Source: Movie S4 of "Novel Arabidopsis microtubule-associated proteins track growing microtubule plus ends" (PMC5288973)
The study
The authors examine two related Arabidopsis thaliana proteins, GPT1 and GPT2, as candidate microtubule-associated proteins. They tag them with GFP and film them in living seedlings, in wild-type plants and in mutants lacking other microtubule-associated proteins.

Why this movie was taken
EB1 proteins bind the growing ends of microtubules and, in animal cells, recruit many other proteins there. To test whether GPT1 behaviour depends on EB1, GFP-GPT1 was expressed in the eb1a eb1b eb1c triple knockout, which lacks all three Arabidopsis EB1 genes. The movie shows interphase root epidermal cells by spinning disk confocal microscopy. Single panel, greyscale; the bright signal is GFP-GPT1, and no separate microtubule marker is shown. The methods give 2 s between images for interphase cells; no clock is printed. Scale bar 5 µm. The wild-type comparison is in a separate movie.

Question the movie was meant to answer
Where is GFP-GPT1 in cells lacking EB1, and how, if at all, does its signal change or move over time?

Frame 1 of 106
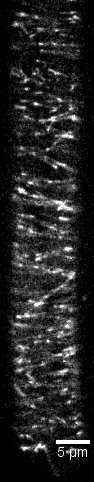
This is an interphase root epidermal cell, and GFP-GPT1 marks its cortex, the thin layer beneath the plasma membrane where plant microtubules lie. In other work on elongating root cells, these microtubules run mostly across the growth axis and guide cellulose deposition, so the wall resists widening while the cell lengthens. They turn over constantly: plus ends grow and shrink, and minus ends may slowly lose subunits. EB1 normally recognises the growing plus end and, in animals, recruits many partners there. All three EB1 genes are knocked out here, so the movie tests whether GPT1 can still find microtubules, and perhaps their growing ends, without EB1.

GPT1 is clearly not just diffuse in this mutant. It concentrates in short streaks, roughly 1–2 µm long, mostly transverse with some oblique, and several line up along fainter tracks that cross the cell. That pattern fits association with a cortical microtubule array, though no second marker confirms it. EB1 is therefore probably dispensable for this localisation. The streaks could be comets on growing ends, patches along the microtubule sides, or overlaps within bundles. A single frame cannot separate these; directional movement of individual streaks would favour growing ends, whereas patches that stay put would favour binding along the sides.

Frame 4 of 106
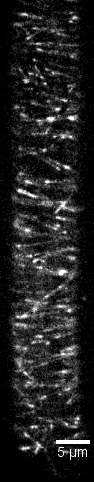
GPT1 is on the move across much of the cortical array within about 6 s, while the array itself keeps its mostly transverse layout. Some streaks hardly move, but many shift or lengthen by roughly a third to half a micron along their own axis, and a few by more. The bright patch on an oblique track in the upper half slides toward the cell's side edge, and a short oblique streak crossing a transverse bundle lengthens at one end. Plus ends growing at several µm per minute, as in Arabidopsis cotyledon cells (about 7 µm/min, PMC5443160), would cover such distances, so many streaks may be growing ends tracked without EB1. Three steps are too few to be sure.

Elsewhere, near mid-cell, two neighbouring patches slide together into one compact bright spot, so this gathering is probably tips on adjacent tracks overlapping rather than GPT1 condensing. A long oblique track dims, which end growth alone does not readily explain. GPT1 exchange along the lattice, microtubule loss or slight focus change could contribute. The protein probably occupies microtubule sides as well as any growing ends.

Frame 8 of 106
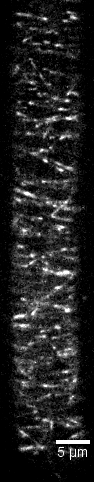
At least some GPT1 now behaves like a marker of growing microtubule ends despite the absence of EB1. Just below the mid-upper crossing point, a faint GPT1 patch brightens, then moves steadily the same way along a dim transverse track, about 0.8 µm in 8 s (roughly 6 µm/min), as a plus end would. The oblique streak nearby extends its lower tip by about 0.7 µm, until it meets the end of a transverse streak and forms a V. Whether the two microtubules touch or merely overlap is unresolved.

The compact mid-cell spot draws back out into a line whose ends move apart along the track, as expected if tips on two overlapping microtubules have met and passed, so its gathering need not mean that GPT1 moved onto the lattice.

Other GPT1 does not fit simple tip tracking. The long streak above loses signal at its outer end while its inner end barely advances, and paired streaks at the cell's side stay put. GPT1 probably occupies both lattice and growing ends.

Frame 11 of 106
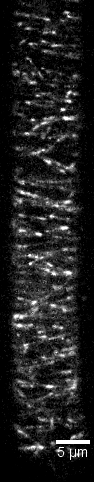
GPT1 is both advancing along microtubules and leaving them, so the pattern turns over within seconds without EB1 while the transverse array persists. The V comes apart almost at once: its oblique arm is nearly gone within 4 s, yet a GPT1 spot stays where its tip met the transverse streak. In other plant cells, steep collisions can trigger shrinkage, but losing about 4 µm in 4 s is several times faster than measured Arabidopsis depolymerisation (about 19 µm/min, PMC5443160). With the tip spot still in place, GPT1 probably left a surviving microtubule. A second thin oblique streak, below mid-cell, also reaches a transverse streak and then fades.

Elsewhere, GPT1 extends about half a micron inward from a patch at the cell's side, roughly 5 µm/min, again compatible with a growing plus end. A neighbouring compact spot lengthens both ways and splits in two. Its two ends part at similar speed, which suggests oppositely growing microtubules more than GPT1 spreading along a lattice.

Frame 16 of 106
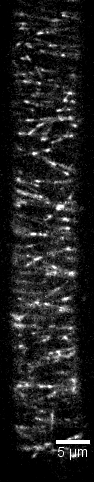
The case for GPT1 riding on growing microtubule ends without EB1 becomes stronger. Below mid-cell, one GPT1 spot glides in a single direction through every frame, covering about 1 µm in 10 s (roughly 6 µm/min) while dimming, and one nearby drifts more slowly the opposite way. Such paths fit plus ends in a cortical array of mixed polarity. Another spot, on a dim transverse track in the upper half, also advances steadily, by about 1 µm. A mid-cell spot draws out into a beaded line as its two ends part at 4–6 µm/min, so opposed growing tips explain this stretching better than GPT1 spreading along one lattice.

Near the cell's lower end, a microtubule that probably runs lengthwise gains GPT1 and extends by about 1 µm, showing that the protein is not restricted to transverse microtubules.

Patches at the cell's side hold position. They may be GPT1 on microtubule sides, but the cortex curves out of the focal plane there, so growth into depth could also look still. GPT1 also builds up where an oblique track meets a transverse one, perhaps just summed signal from overlapping microtubules.

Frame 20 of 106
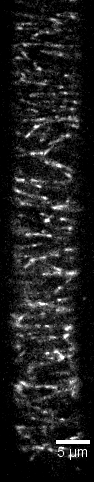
GPT1 keeps advancing on some microtubules without EB1, and one now looks distinctly comet-like. At mid-cell, the leading spot of an oblique track moves about 0.6 µm in 8 s (roughly 5 µm/min) while the track behind it dims, as expected when a protein favours the growing end and leaves older lattice. The transverse streak just below extends at one end at a similar rate.

Between them, a short oblique streak gains a second arm, which lengthens away from the junction while GPT1 gathers at the other arm's lower tip. The arm continues the line of a transverse streak that had ended at this point, so two crossing microtubules growing onward are more likely than branching nucleation, although only a tubulin marker would settle it.

The bright mid-cell patch keeps lengthening at both ends at an end-like rate, as opposed tips would. The lengthwise streak near the cell's lower end instead fades along its whole length rather than shortening from a tip. That favours GPT1 release or focus drift over end-on depolymerisation.

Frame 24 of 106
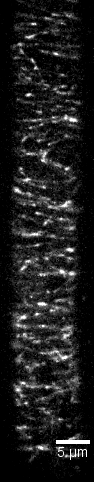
GPT1 is now moving as several separate end-like spots in the cell's lower half, a clear sign that it can follow growing microtubules without EB1. On neighbouring transverse tracks, three spots glide toward the same side of the cell through every frame, covering 0.6–0.9 µm in 8 s (about 4–7 µm/min). Their shared direction suggests local agreement in microtubule polarity, though this is a small sample. One of these spots leads out of the bright mid-cell patch, whose other end extends the opposite way, so this patch is probably built by tips growing apart.

At the upper junction, the oblique arm's lower tip carries GPT1 about 1 µm past the transverse streak to the next oblique one, while signal behind it thins and breaks. That favours a microtubule growing across over branching nucleation.

Another transverse patch simply fades in place, and a compact spot just above holds still, so stationary, probably lattice-bound, GPT1 persists too.

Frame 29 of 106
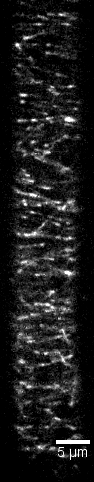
Without EB1, GPT1 now marks two tips leaving the same junction. Just above mid-cell, a short oblique streak and a second arm lengthen away from each other, and after 6 s each carries GPT1 concentrated at its far end, having advanced about 0.5–0.6 µm (5–6 µm/min, a plausible plus-end speed). The oblique track also continues faintly beyond the junction, which favours two overlapping microtubules over a new branch, though without a tubulin marker this is a guess.

Once the oblique track reaches a transverse bundle, GPT1 no longer peaks at its tip and lies brightest partway along it. This last step covers more than half a micron in 2 s, so it probably includes GPT1 binding to existing lattice.

GPT1 also extends inward from the cell's side at end-like speed, and decorates steep tracks crossing the transverse array lower down. Near the cell's upper end, an oblique streak holds its tip for 6 s, then fades almost whole, suggesting GPT1 release, rapid microtubule loss or a focus change.

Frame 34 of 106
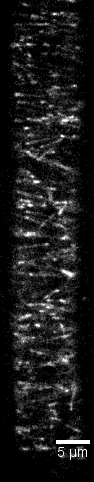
GPT1 still behaves as an end-tracking protein without EB1, while other microtubules lose it along their length. Just above mid-cell, near the cell's side, an oblique microtubule carries GPT1 brightest at its lower tip, which advances about 0.7–0.9 µm in 10 s (roughly 5 µm/min). A second oblique streak in the lower half lengthens toward the cell's side at a similar rate. Both fit plus-end growth.

The thinner oblique track nearby goes the other way. It stretches about 0.7 µm in one 2 s step, too fast for normal growth and so probably GPT1 binding existing lattice. Its lower end then separates from the transverse bundle, and the whole track dims. Shrinkage after meeting the bundle, or severing at the junction, could open this gap, but the overall dimming suggests GPT1 release or focus change contributes.

A steep streak over 1 µm long also appears within one step, more like binding or microtubule displacement than growth. The brightest patch, lower at the cell's side, gains GPT1 where a tip crossing the cell has just arrived. It hardly moves, but at this edge the cortex turns away from focus, so stalled tips, overlap or growth into depth are as likely as a lasting lattice-bound pool.

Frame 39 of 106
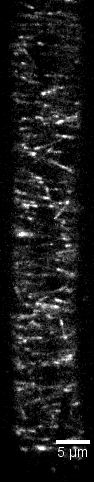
Without EB1, GPT1 still advances on some microtubule tips. In the cell's lower half, two spots on one oblique line move apart. One heads toward the cell's side by up to 1 µm in 10 s (roughly 4–6 µm/min). The other moves the opposite way at similar speed until it meets a transverse bundle. Two overlapping microtubules of opposite polarity would explain this. In the upper part of the cell, a diffuse patch sharpens into a leading spot that advances about 1 µm while brightening, and the oblique tip near mid-cell keeps lengthening at a similar rate.

GPT1 also loads and leaves the lattice. A steep streak fills along more than 1 µm in 2 s, then brightens and dims on the same line, favouring exchange over growth, although its upper end also creeps forward. Higher up, an oblique track loses GPT1 in its middle while its outer part holds position, which could also reflect severing. The brightest patch at the cell's side fades largely in place; the patch on the opposite side stays.

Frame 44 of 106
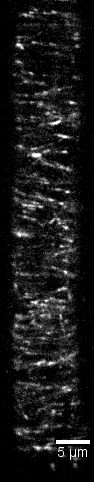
Several GPT1 tips still advance together without EB1. Near mid-cell, three neighbouring, nearly transverse tracks extend toward the same side of the cell. The leading spot on the shallow oblique track and the inner end of the paired streaks each gain about 0.7–0.8 µm in 10 s (4–5 µm/min), and a fainter spot below moves more slowly. This supports plus-end tracking and local agreement in polarity.

The nearby steep oblique microtubule separates GPT1's two pools. Its lower tip keeps advancing, about 0.75 µm in 10 s (4–5 µm/min), even as some 2 µm of signal behind it dims and then vanishes within a single 2 s step, leaving a bright remnant at the tip. That is far too fast for ordinary depolymerisation, so GPT1 has probably left the lattice while staying on the growing end. The rest of the cell does not dim in that step, so a general focus shift is unlikely. The remnant then gains a second arm, perhaps on a crossing microtubule.

At the upper junction, GPT1 briefly decorates a thin crossing track, then concentrates into a bright, nearly stationary spot, where overlapping microtubules could offer more binding sites.

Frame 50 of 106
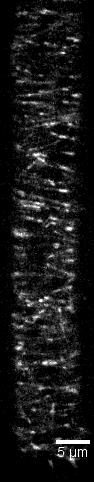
GPT1 keeps advancing on growing tips without EB1 while its lattice-bound pool flickers. Below mid-cell, an oblique streak extends inward from the cell's side by about 0.8 µm in 10 s (4–5 µm/min). Signal then fills several microns of track ahead of it within one step, and in the last step its leading part dims while two spots just ahead brighten, probably because GPT1 bound nearby microtubules. Just below, another oblique track lengthens at a similar speed, and above mid-cell a spot glides toward the cell's side.

At the upper junction, the bright GPT1 patch breaks up, and a new arm appears and lengthens at near plus-end speed. Branching nucleation or a crossing microtubule could produce it.

The steep oblique track that had vanished relights over about 2 µm in one step, then fades again. That supports my earlier reading that GPT1 left a surviving lattice, though a local focus change remains possible. The lengthwise streaks also brighten and dim along fixed lines, and the patch at the cell's side stays put.

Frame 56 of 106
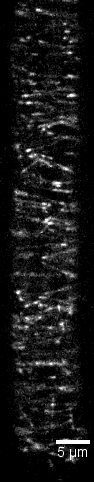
Without EB1, GPT1 still leads several growing tips, and the paired transverse streaks near mid-cell now look more comet-like. As their rear portions dim, GPT1 gathers into leading spots that have advanced about 0.8 µm in 12 s (roughly 4 µm/min), as expected if it favours a growing end and leaves older lattice behind it.

Just below, an oblique arm lengthens by about 1.2 µm (roughly 6 µm/min, a plausible plus-end speed) while the tip of a nearly transverse microtubule approaches its junction. GPT1 then brightens there, perhaps just from overlapping microtubules, while the arm's far tip fades.

The lattice-bound pool also changes. At the upper junction, GPT1 intermittently fills the gap to an oblique streak near the cell's side, faster than growth could. The side patch I described as staying put now fades in place, so this pool is also temporary, unless focus shifted. Lower down, a compact patch spreads into a beaded transverse line whose two ends part steadily, so opposed growth explains it better than lattice binding.

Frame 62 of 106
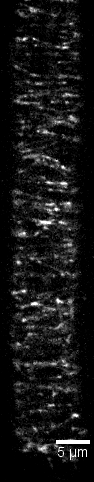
Without EB1, GPT1 now separates into two tips moving in opposite directions. Above mid-cell, the upper of two parallel transverse streaks lengthens at both ends, each advancing about 0.9–1 µm in 12 s (4–5 µm/min), while its middle dims until two spots remain. Such steady divergence favours overlapping microtubules with opposed growing plus ends over GPT1 simply spreading along a lattice. Just below, a separate spot brightens while gliding about 1 µm toward the cell's side at similar speed.

At the junction beneath, GPT1 builds into a bright streak nearly 2 µm long, probably through binding where microtubules overlap, although added growth could contribute. The oblique arm there stops advancing and loses GPT1 behind its tip within one 2 s step. The tip then fades too, before GPT1 returns to the arm's outer part within a few seconds. That loss is too fast for ordinary depolymerisation, and the return suggests a paused microtubule that survived while GPT1 left and rebound.

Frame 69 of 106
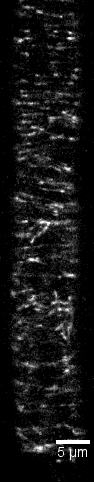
GPT1 returns to an oblique microtubule below the mid-cell junction, then follows its tip without EB1. About 1.5–2 µm of the arm brightens within a single 2 s step, which is too fast for growth. Its lower tip then advances steadily by about 1 µm in 10 s (roughly 6 µm/min), a plausible plus-end rate. If this is the arm that faded before, its microtubule probably survived and only lost GPT1, though a focus change or a new overlapping microtubule remains possible. The junction streak meanwhile dims and breaks up, so that pool is also temporary.

The two GPT1 tips on the upper paired streak keep separating for 10 s, then stop and weaken, suggesting paused growth or loss of GPT1. The streak below stretches in a similar way. Beneath them, one GPT1 front moves about 1.2 µm toward the cell's side past a nearly stationary spot. The two briefly form a bright cluster that then disperses, so passing overlap may explain some of these accumulations.

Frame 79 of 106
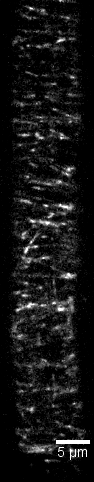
Without EB1, GPT1 now leads tips out of the mid-cell junction both ways along the same oblique direction. Below it, signal extends about 1 µm in 4 s, rather fast for growth alone, so lattice binding probably adds to it. The tip then creeps about 0.6 µm in 16 s near a transverse track while GPT1 behind it thins and breaks, then partly returns as a fine line, supporting a surviving microtubule. On the other side, a spot advances about 1.5 µm in 16 s (roughly 6 µm/min) and separates from the junction streak like a comet. Overlapping microtubules of opposite polarity would explain both.

Just above, a transverse streak extends steadily toward the cell's side at about 4 µm/min, while a neighbouring spot stalls and fades, probably a pause or loss of GPT1. In the lower half, the tip of a lengthwise microtubule climbs steadily by about 1.8 µm in 20 s (roughly 5 µm/min), so end tracking is not confined to transverse microtubules. A bright patch at the cell's side stays fixed for all 20 s beside these moving tips, either a stationary pool or tips held at the cell edge.

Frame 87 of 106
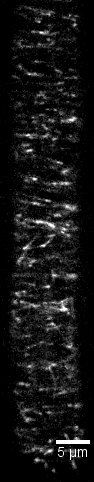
Without EB1, GPT1 keeps leading microtubule tips around the mid-cell junction. On the transverse track above, a spot moves steadily toward the cell's side by about 1.2 µm in 16 s (4–5 µm/min). The comet that separated from the junction slows to about 3–4 µm/min and dims, probably because growth is slowing or GPT1 is being lost.

Below the junction, a new oblique spot appears, barely moves for 4 s, then advances at a plausible plus-end speed. In the last 2 s it gains about 0.7 µm as it joins a transverse streak. That jump exceeds normal growth, so overlap or binding to existing lattice probably contributes. Another GPT1 peak advances about 0.6 µm within the junction streak, then stalls before the streak fills along about 3 µm.

The neighbouring oblique arm holds its bright lower end while signal behind it repeatedly thins and returns, again suggesting exchange on a surviving microtubule. The side patch below dims. The GPT1 that appears further inward on its track is the tip of the climbing lengthwise microtubule, which reaches this transverse track and brightens where the two cross, so it need not have come from the patch.

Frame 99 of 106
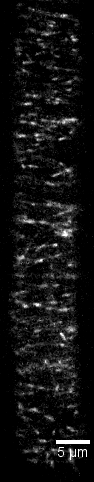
Without EB1, two GPT1 tips, both heading toward the cell's side, now run together there. One spot emerges from the dimming junction streak, while another advances on a track just below at similar speed (about 5–6 µm/min). They merge into a bright cluster that nearly stops, so passing overlap probably explains at least part of this accumulation. The junction streak meanwhile breaks into segments, and its opposite end extends the other way at roughly 3–4 µm/min, so tips of both polarities leave this bundle.

Below, one oblique arm loses GPT1 along its length. The other detaches from the junction as signal behind it fades, and gains a second arm that extends about 0.9 µm in 16 s before GPT1 concentrates at its far end. This could be a crossing microtubule or branching nucleation.

Above the junction, another tip advances at about 5 µm/min, then thins into a faint line. Higher up, a bright patch at the cell's side stays fixed for all 24 s, a stationary pool or tips arriving where the cortex curves away.

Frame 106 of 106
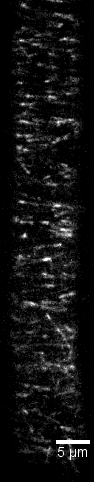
Without EB1, GPT1 still leads growing-end-like tips to the close of the movie. In the upper part of the cell, the tip of an oblique track moves steadily inward from the cell's side, about 1.2 µm in 14 s (roughly 5 µm/min), while fainter GPT1 marks the path behind it. Below the mid-cell junction, a transverse spot brightens and advances at about 4 µm/min.

The lattice pool behaves differently. In the lower half, a short oblique streak gives way within a few seconds to GPT1 along a line several microns long, far too fast for growth, so binding to existing lattice is likely. The junction streak breaks up further, and the cluster where two tips met resolves into stacked parallel streaks, supporting overlap of neighbouring microtubules.

Overall, GPT1 needs no EB1 to reach the cortical array or, most probably, to advance with growing ends. Whether EB1 tunes its amount or speed requires the wild-type comparison, and confirming plus ends needs a tubulin marker.

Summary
Cortical microtubules of an elongating root cell form a mostly transverse array that, in other work, guides cellulose deposition. Over about 210 s, GFP-GPT1 labels this presumed array in a cell lacking all three EB1 proteins. The layout persists while individual streaks turn over within seconds to tens of seconds. From the first frames to the last, and along the whole cell, most GPT1 spots travel. About three quarters of the spots followed for 18 s or more advance steadily along a track, at a median near 4 µm/min (most 2.6–4.8). Some do so for over 70 s and more than 5 µm. On average they are comets, with a sharp front and a trailing tail. Tips going opposite ways pass, or part from a shared starting point (from about 16 s mid-cell; again by 122 s), as expected from an array containing both polarities. Lengthwise microtubules carry such tips too (around 124–166 s).

A fainter second pool probably sits along microtubule sides. It fills or leaves 1–2 µm of track within one 2 s step (around 82, 88 and 126 s), faster than ordinary growth or shrinkage. Nearly stationary spots are a small minority (under a tenth) and are relatively commonest at one side of the cell, where the curving cortex could make moving tips look still. The signal falls steadily by about half, most probably from bleaching.

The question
Without EB1, GFP-GPT1 still concentrates in streaks and spots on what is most probably the cortical microtubule array, and its main behaviour is to travel directionally like a growing plus end. Frame 1 shows the localisation; frames 8–24, 39–44, 56–62 and 69–84 best show advancing tips; frames 39–50 and 57–69 show rapid loss and return along tracks.

The movie answers the question well for localisation and movement, which clearly persist without EB1. There is no tubulin marker here, so plus-end identity is inferred. In the companion wild-type movie, moving GPT1 spots have the same comet shape and tubulin signal lies behind them and drops ahead, which supports the inference. In other work, lower EB1 levels left microtubule growth rates unchanged (PMC6124560). Whether EB1 changes GPT1's amount, speed or comet length still needs matched wild-type measurements.

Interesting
First, GPT1 vanishes from one steep oblique track while its tip keeps advancing (frames 39–50), with a similar loss and return lower down (frames 57–69). The losses are faster than Arabidopsis shrinkage (about 19 µm/min, PMC5443160) and come without a dip in the whole cell's signal. GPT1 may exchange rapidly on surviving microtubules. I am moderately confident, since local focus shifts or new microtubules could mimic this. Two-colour imaging with tubulin, plus FRAP of GPT1, would test it.

Second, GPT1 builds up where tracks meet, especially at the mid-cell junction (frames 62–87), and the late cluster forms as two tips run together at the cell's side, then resolves into stacked streaks by frame 106. GPT1 might prefer crossovers or bundles, or overlapping microtubules might simply sum its signal. Confidence in a real preference is low. GPT1-to-tubulin ratios at crossovers, and bundling assays with purified GPT1, would separate these.

Third, neighbouring tips tend to advance the same way. In two stretches of the upper half and one in the lower half, nearly nine in ten or more of the clearly transverse tips share a direction, while elsewhere both directions mix. This suggests local domains of microtubule polarity. Confidence is moderate, because successive tips on one track are not independent and only one cell is shown. Tracking tips in several mutant and wild-type cells, with an EB1-independent end marker, would show whether domains are real and whether EB1 influences them.

